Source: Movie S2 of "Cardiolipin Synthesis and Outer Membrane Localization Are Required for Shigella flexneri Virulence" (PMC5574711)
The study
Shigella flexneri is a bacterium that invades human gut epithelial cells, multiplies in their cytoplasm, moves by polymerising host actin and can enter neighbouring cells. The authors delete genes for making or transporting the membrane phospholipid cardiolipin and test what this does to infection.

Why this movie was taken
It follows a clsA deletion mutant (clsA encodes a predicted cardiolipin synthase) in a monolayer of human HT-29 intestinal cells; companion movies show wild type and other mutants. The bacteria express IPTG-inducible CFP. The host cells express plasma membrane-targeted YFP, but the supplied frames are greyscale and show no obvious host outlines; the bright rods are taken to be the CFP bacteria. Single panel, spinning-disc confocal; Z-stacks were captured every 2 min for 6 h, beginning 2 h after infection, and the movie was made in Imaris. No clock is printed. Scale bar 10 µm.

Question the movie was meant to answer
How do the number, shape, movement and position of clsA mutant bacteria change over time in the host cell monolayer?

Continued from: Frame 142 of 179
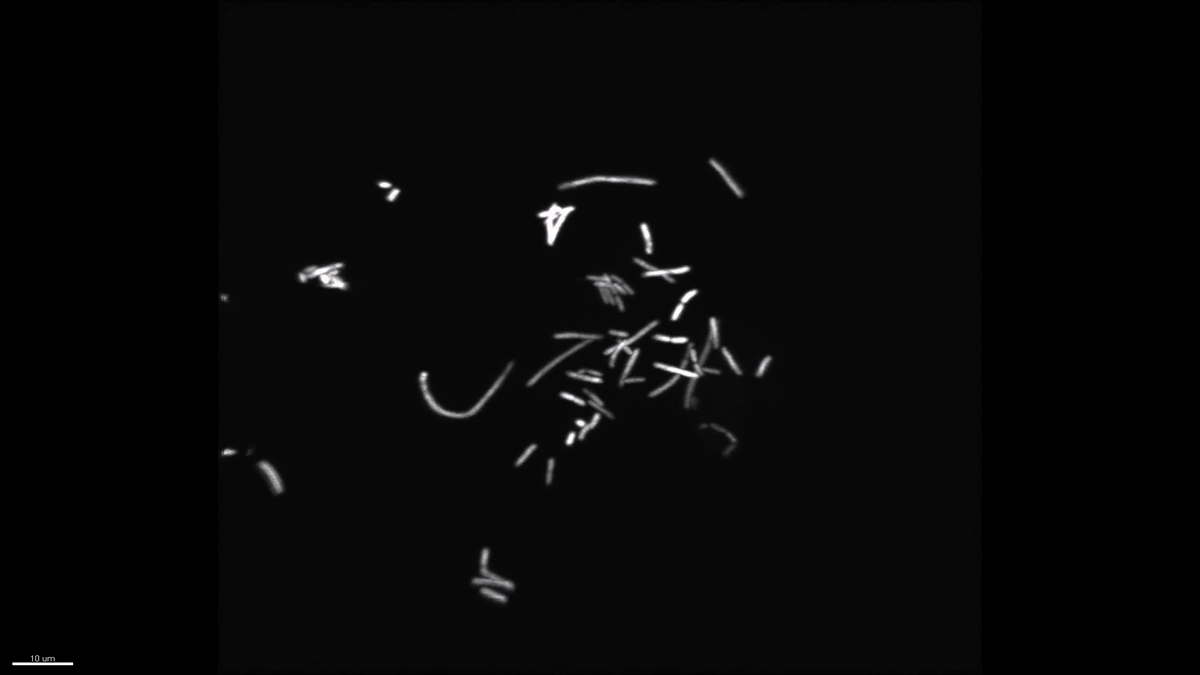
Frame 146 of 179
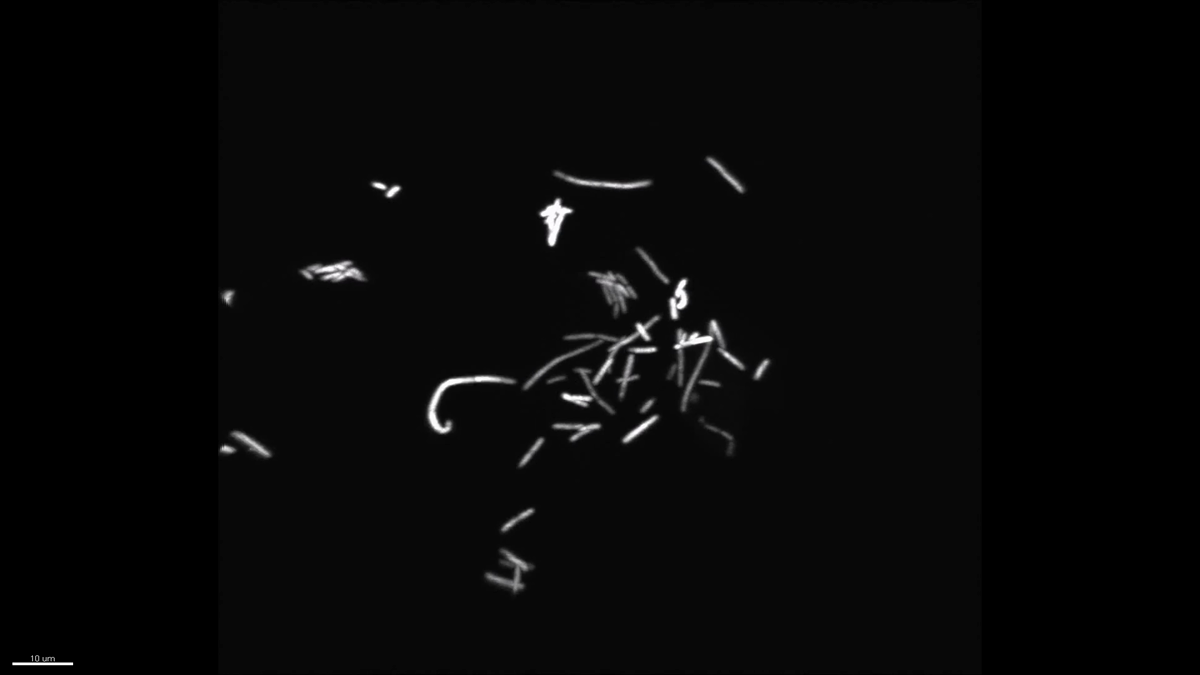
Movement dominates these 8 min: *clsA* mutants are repositioned rapidly, while growth and division are hard to see. The filament bends from a U into a tight hairpin, briefly takes an S shape, then forms a hook. One end stays within a few micrometres, facing the central group, while the other sweeps roughly 5-10 µm every 2 min. The fold first travels toward the mobile end, so it cannot be one weak septal hinge. Probably actin drives that end while host structures restrain the other, though actin and host boundaries are unseen. The filament stays unsplit and measures about 26 µm when it lies most open; folding and tilting hide part of it at other times, so slight growth cannot be excluded.

Shorter rods also remain motile. Bright right-hand rods regroup, and one rod now lies about 8 µm above the reshuffled lower group, having either left it or come from the central cluster. The long upper body merely reverses its curve at about 16 µm, so strong motility is not shared by every long mutant. Cell-to-cell spread remains unproven.

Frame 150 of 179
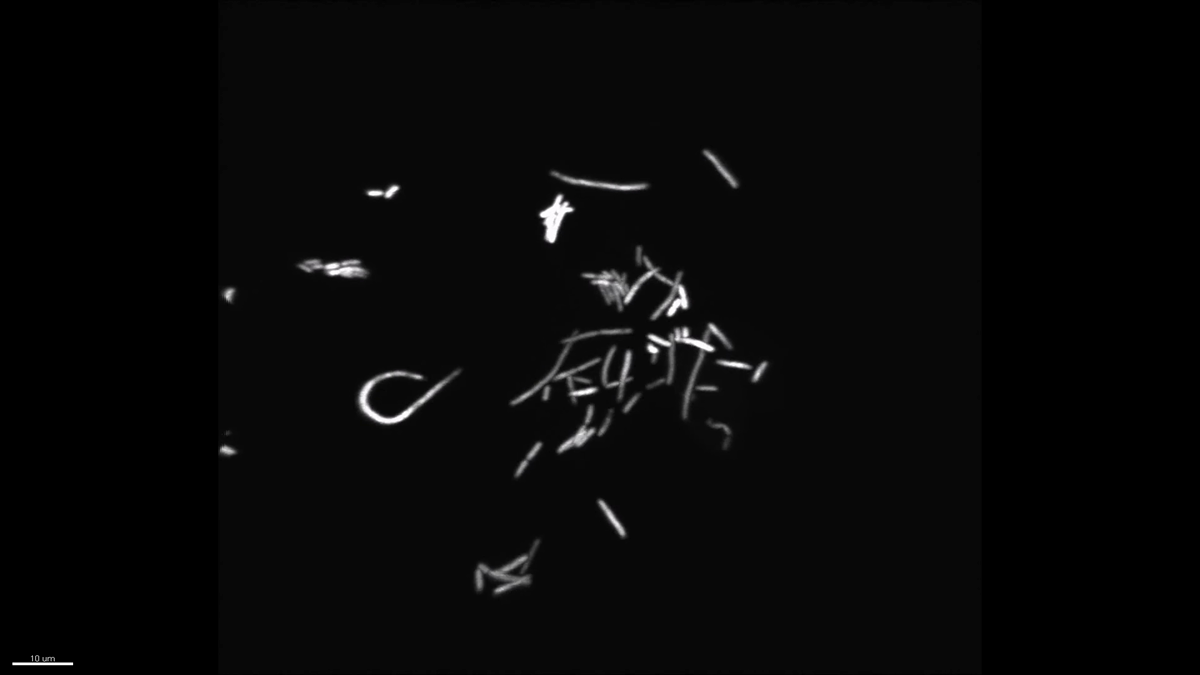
The *clsA* mutants remain strongly motile, but in bursts. A bright rod of about 7 µm below the central group appears to travel some 16 µm in 4 min, then nearly stops. That is about 4 µm/min, consistent with actin propulsion that stalls or meets an obstacle, while the bright upper clump and long upper body barely move.

The filament draws away from the central group, tightens into a hairpin, loops across itself and reopens as a teardrop, all without splitting. Crossing arms must lie at different depths, supporting a flexible body under changing force. The end that seemed restrained now retreats about 9 µm, so any hold was temporary. The filament measures about 28 µm early in the interval and 32-33 µm in the teardrop. Elongation near the population's earlier doubling rate would supply much of the gain since it last lay open, with length formerly hidden by tilt supplying the rest.

Below the central group, a rod develops a midcell CFP gap with its halves still aligned, suggesting septation before sister separation. Entry into new host cells remains unproven.

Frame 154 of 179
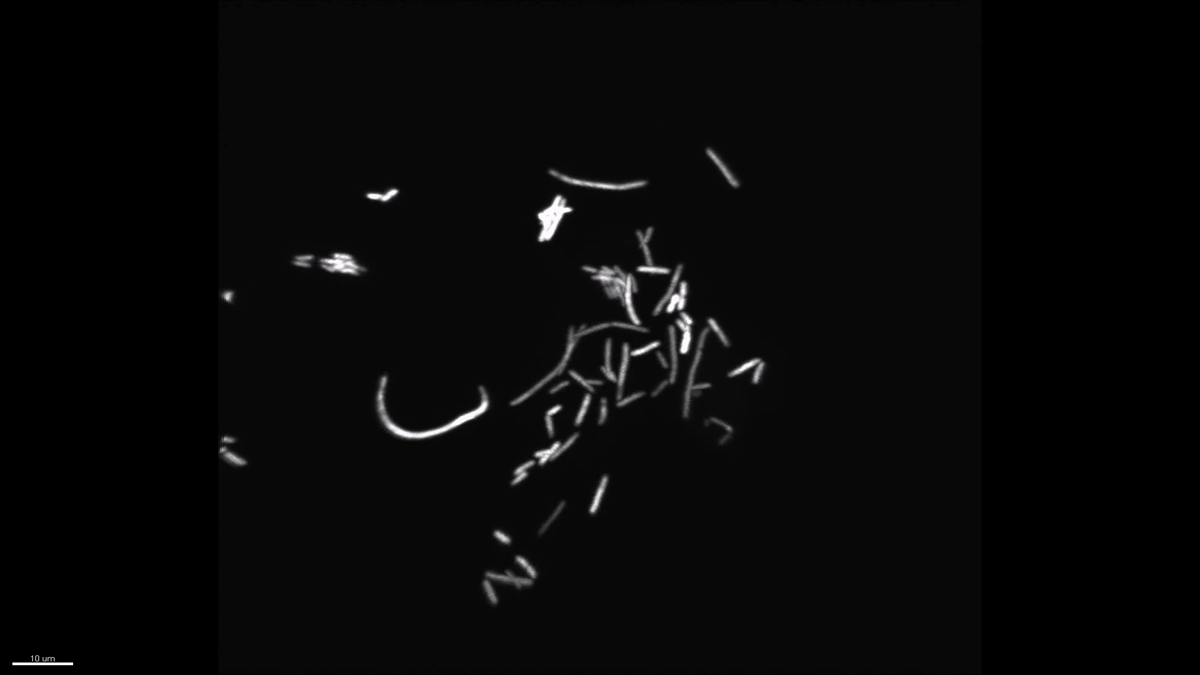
The *clsA* mutants confirm that septation can finish: the gapped rod below the central group becomes two sisters lying offset and nearly parallel. They stay aligned for at least 2 min, then slip past one another within the next 2 min, so the envelope has probably split at midcell.

The filament remains undivided at about 30 µm while its teardrop opens into a U. In the last 2 min its left end holds still, whereas its right arm advances about 4-5 µm toward the central group and its tip folds into a sharp hook. That end probably meets a host structure while still being pushed, though no actin or host boundary is visible.

The fast rod near the lower group mostly pivots, shifting only 4-5 µm in 8 min, so its stall persists. Meanwhile the lower group loosens and rods below the central group reshuffle, while the bright upper clump and long upper body barely move. Motility therefore continues, but unevenly.

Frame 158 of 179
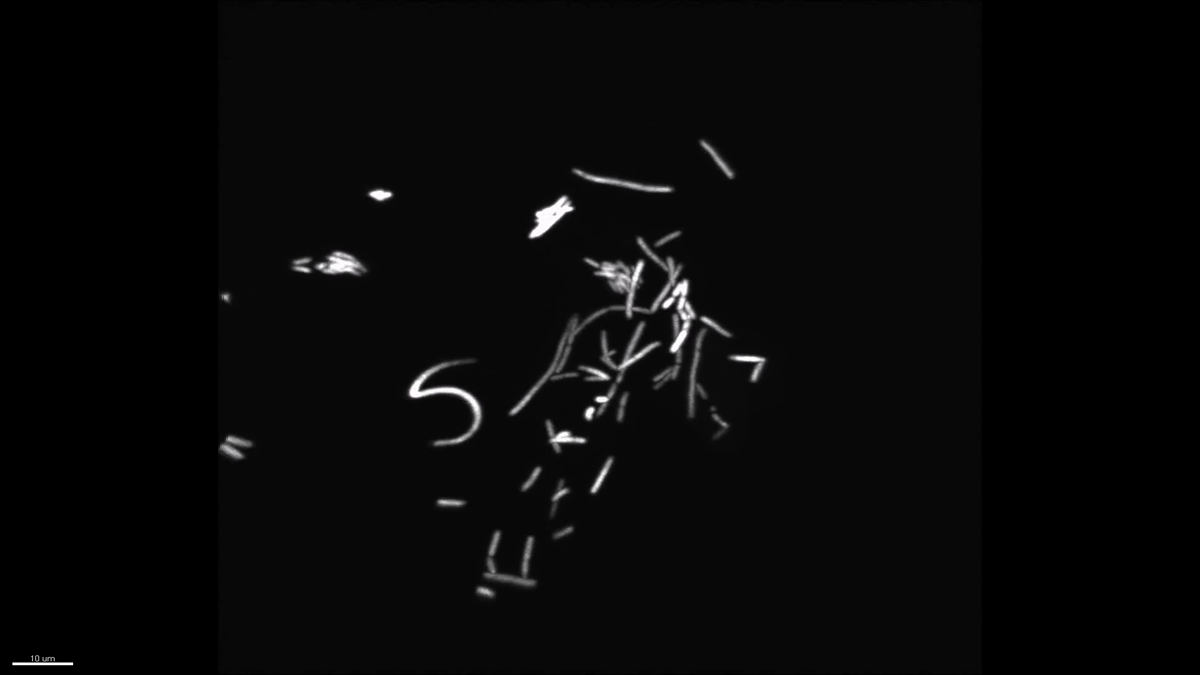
The *clsA* filament is being buckled by forces along its body. Its hooked right tip opens within 4 min and moves about 6 µm toward the central group, while the left end barely shifts, so whatever bent the tip was only a brief obstacle. An S-bend then grows, and in the last 2 min it tightens into a sharp fold as both ends swing about 5-6 µm. Actin propulsion against host structures probably supplies the force, though neither is visible. The filament stays unsplit at about 30-34 µm.

Shorter rods keep dispersing. Below the central group, an offset pair, probably the recently septated sisters, draws tight and then parts: one stays near its site while the other travels at about 2.5 µm/min, leaving them about 13 µm apart. Motility can therefore differ even between likely sisters. The formerly fast rod creeps about 3 µm, and the bright upper clump stays put.

Two long bodies at the central group's edge seem joined, part and overlap again, so crossing rods can mimic filaments.

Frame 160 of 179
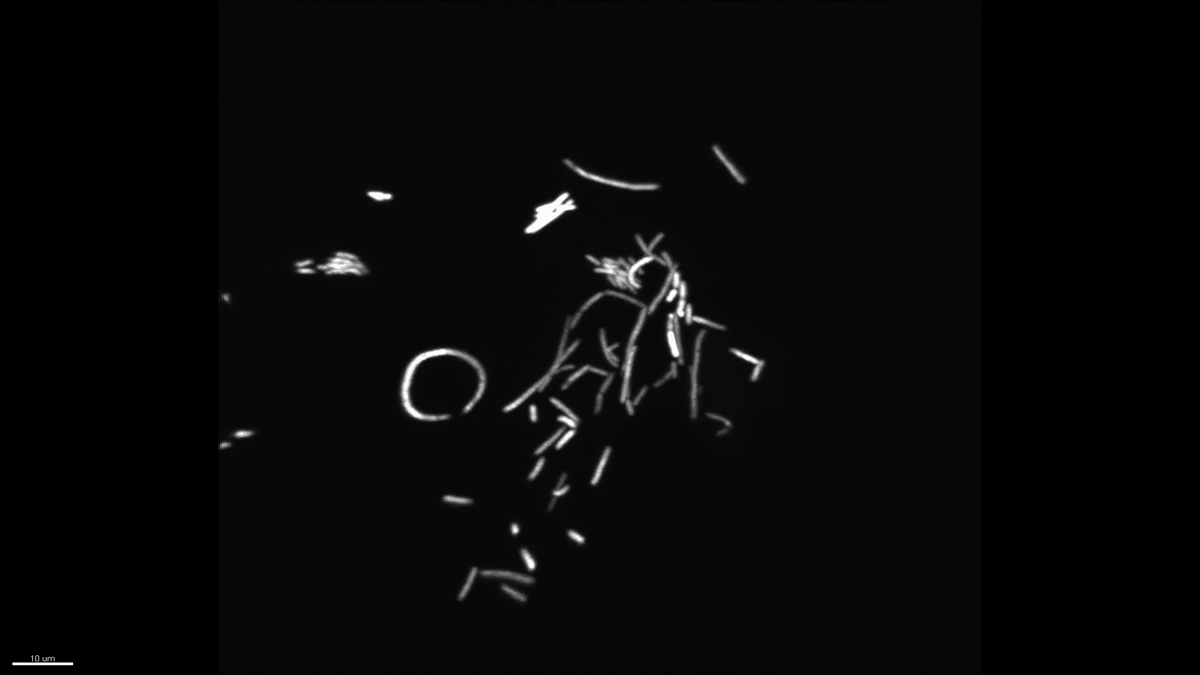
The *clsA* filament springs from a folded S into an almost closed ring within 4 min, so it can redistribute bending along its whole length. Midway it loops across itself, with one end lying inside the loop; that end then swings out until the tips sit only about 2-3 µm apart. The former sharp fold becomes part of a smooth curve, further evidence against a fixed septal hinge. The ring is about 12-13 µm across, near a host cell's width, so the filament may be pressed along the inner cortex of one cell, though no host edge is visible. At roughly 33 µm, it has neither split nor clearly grown.

A rod of about 9 µm beside the pale central raft bows and then probably becomes the tight arc seen there, so flexibility is not unique to the giant filament. Shorter rods below the central group and in the lowest group reshuffle, some foreshortened by tilting, while the bright upper clump and left raft hold their places. Motility remains uneven, and no new division is clear.

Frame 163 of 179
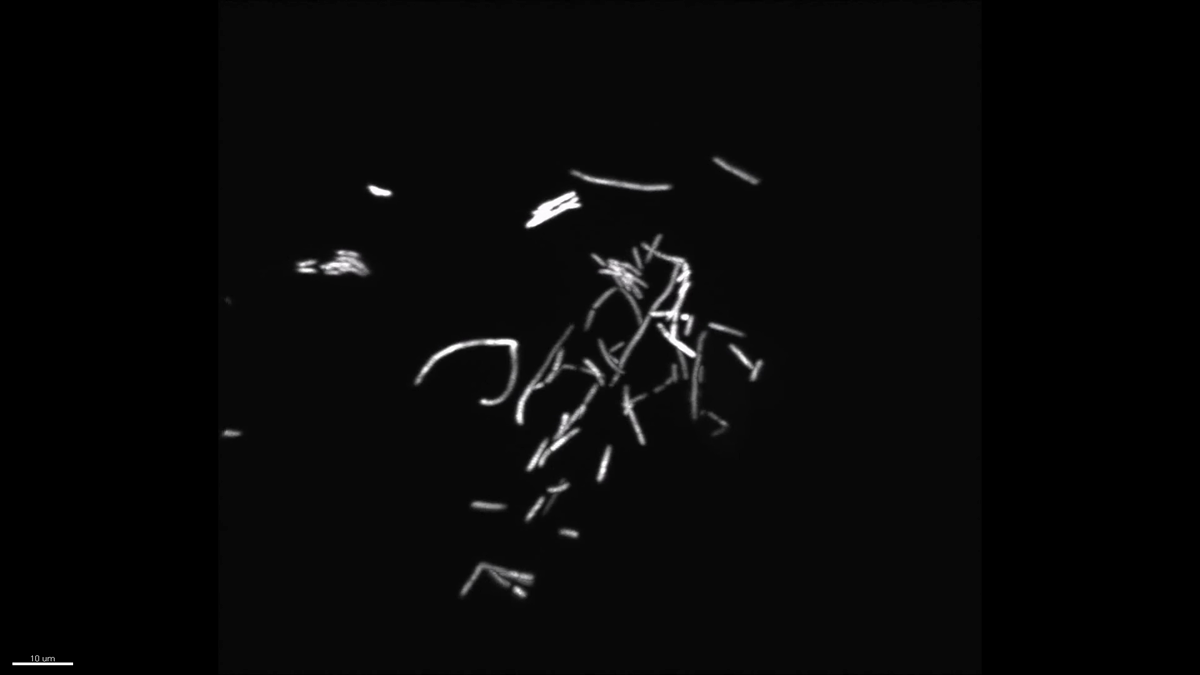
The *clsA* filament is again being compressed along its length. The ring opens within 2 min into an arch, and over the next 4 min a broad bend sharpens to nearly a right angle. The left limb slides forward at about 1.4 µm/min and the corner advances about 4-5 µm every 2 min, while the hooked right tip shifts only 1-2 µm. Probably actin pushes the left limb against a restrained leading part, though neither actin nor host structures are visible. The corner now lies about 5 µm beyond the former ring, which weakens my suggestion that a fixed cell edge shaped it. At about 32-33 µm, the filament remains unsplit.

The bright bowed rod beside the central raft tightens into a hook, then loses that shape within 2 min; it may have straightened or tilted in depth. Short rods below keep reshuffling, while the upper clump and left raft stay nearly fixed. No division is clear.

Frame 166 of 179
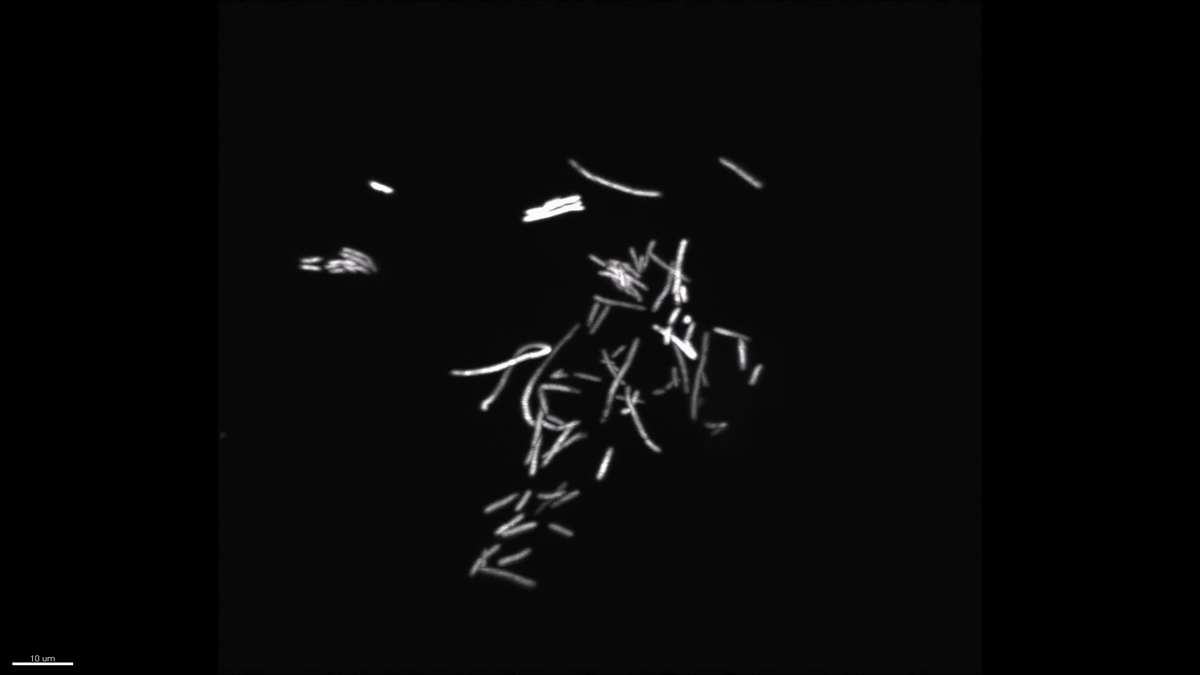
The *clsA* filament is still being driven into itself, now folding over a held end. Its left limb slides forward at about 1 µm/min and the corner advances about 5-6 µm, while the far tip stays within about 1 µm and loses its hook. Within 6 min the right angle closes into a hairpin whose arms cross in projection. The arm beyond the fold gains a few micrometres as the left limb shortens, so the fold travels along the body. This fits actin pushing the left limb against a restrained tip, though neither actin nor an anchor is visible. At about 33 µm, the filament remains undivided.

In the central group, an apparently continuous 23 µm body opens a gap, and its parts end about 5 µm apart. The arch under the pale raft likewise resolves into a straight rod beside shorter ones. Late-separating sisters or overlapping rods could explain both. Short rods below reshuffle toward the lowest group, while the upper clump and left raft stay put.

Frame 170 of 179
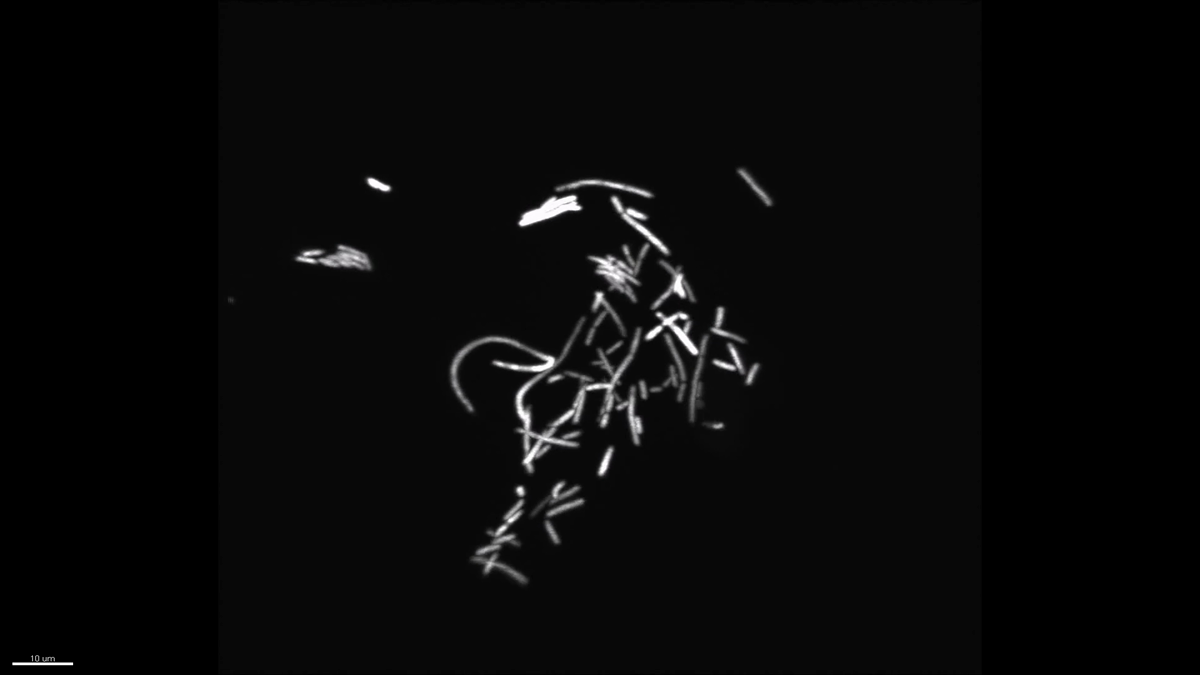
The *clsA* filament is being fed through its fold, apparently pushed from one end. Its bright left limb slides toward the fold at nearly 1 µm/min and shortens from about 16 to 10 µm. The fold itself slips only about 2 µm along the edge of the central group, and the far tip moves 2-3 µm. The length passed around the bend makes the far arm bulge into a broad arch. The fold now seems nearly pinned while the body slips past it, fitting actin pushing against an obstacle, though neither is visible. The filament measures about 35-37 µm and stays unsplit; unfolding from depth or slow growth could explain the gain.

A bright body at the upper right of the central group bows over 4 min, then its leading end springs about 10 µm toward the upper clump in 2 min, consistent with actin-driven escape. A short rod then lies alongside, perhaps a separating sister or a companion. The long upper body inverts its curve and slides back about 5 µm in 4 min, so it is not immobile. The upper clump and left raft barely move.

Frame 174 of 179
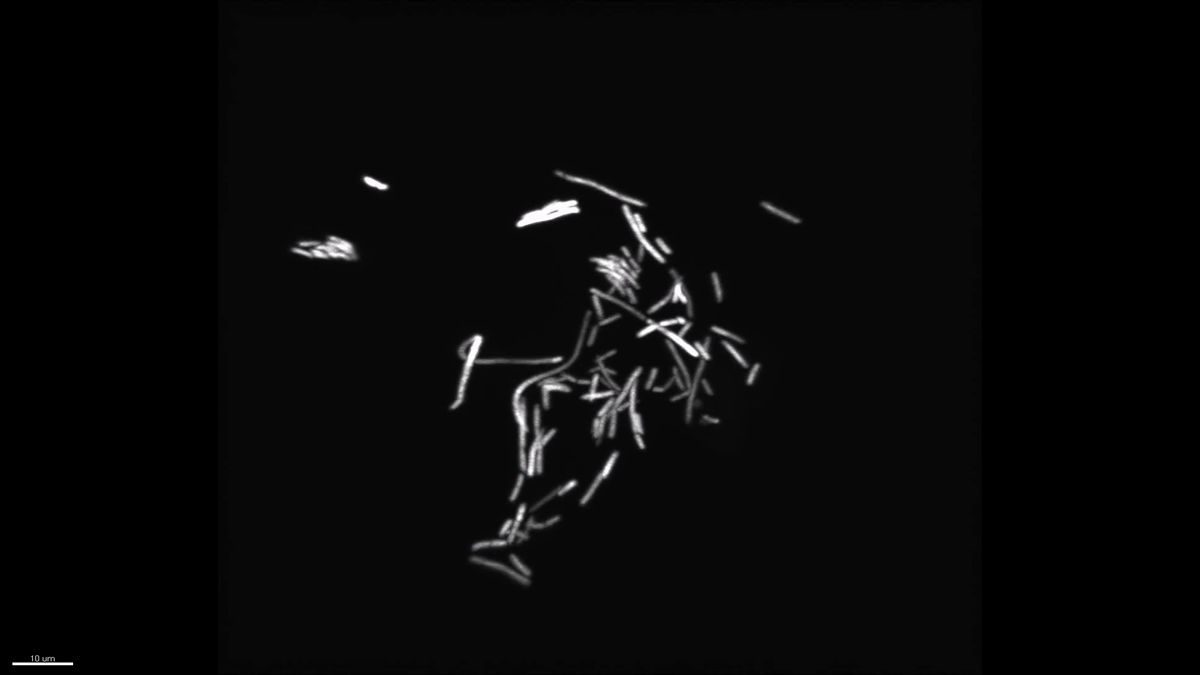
The *clsA* filament has been driven completely through its own fold. Its bright inner limb slides into the bend at a steady 1.2 µm/min or so, shrinking from about 10 µm to nothing in 8 min, while the bend shifts by only about 1 µm and finally becomes the filament's end. The far tip moves only about 3 µm, so the arch takes up the added length: it kinks at its crown, then collapses into a tight loop with crossing arms. Actin pushing on that end remains the likely motor, though unlabelled. The filament looks undivided at roughly 33-37 µm, but its crossing arms and likely tilt prevent any judgement of growth here.

The bend sat against a second long, curved body edging the central group. That bacterium, or a host boundary both follow, may be the obstacle. It appears continuous for over 20 µm, so a second filament is possible, though overlapping rods could mimic one.

The isolated upper-right rod moves about 3 µm in 2 min, then slows. Short rods below reshuffle, while the upper clump stays fixed. No division is clear.

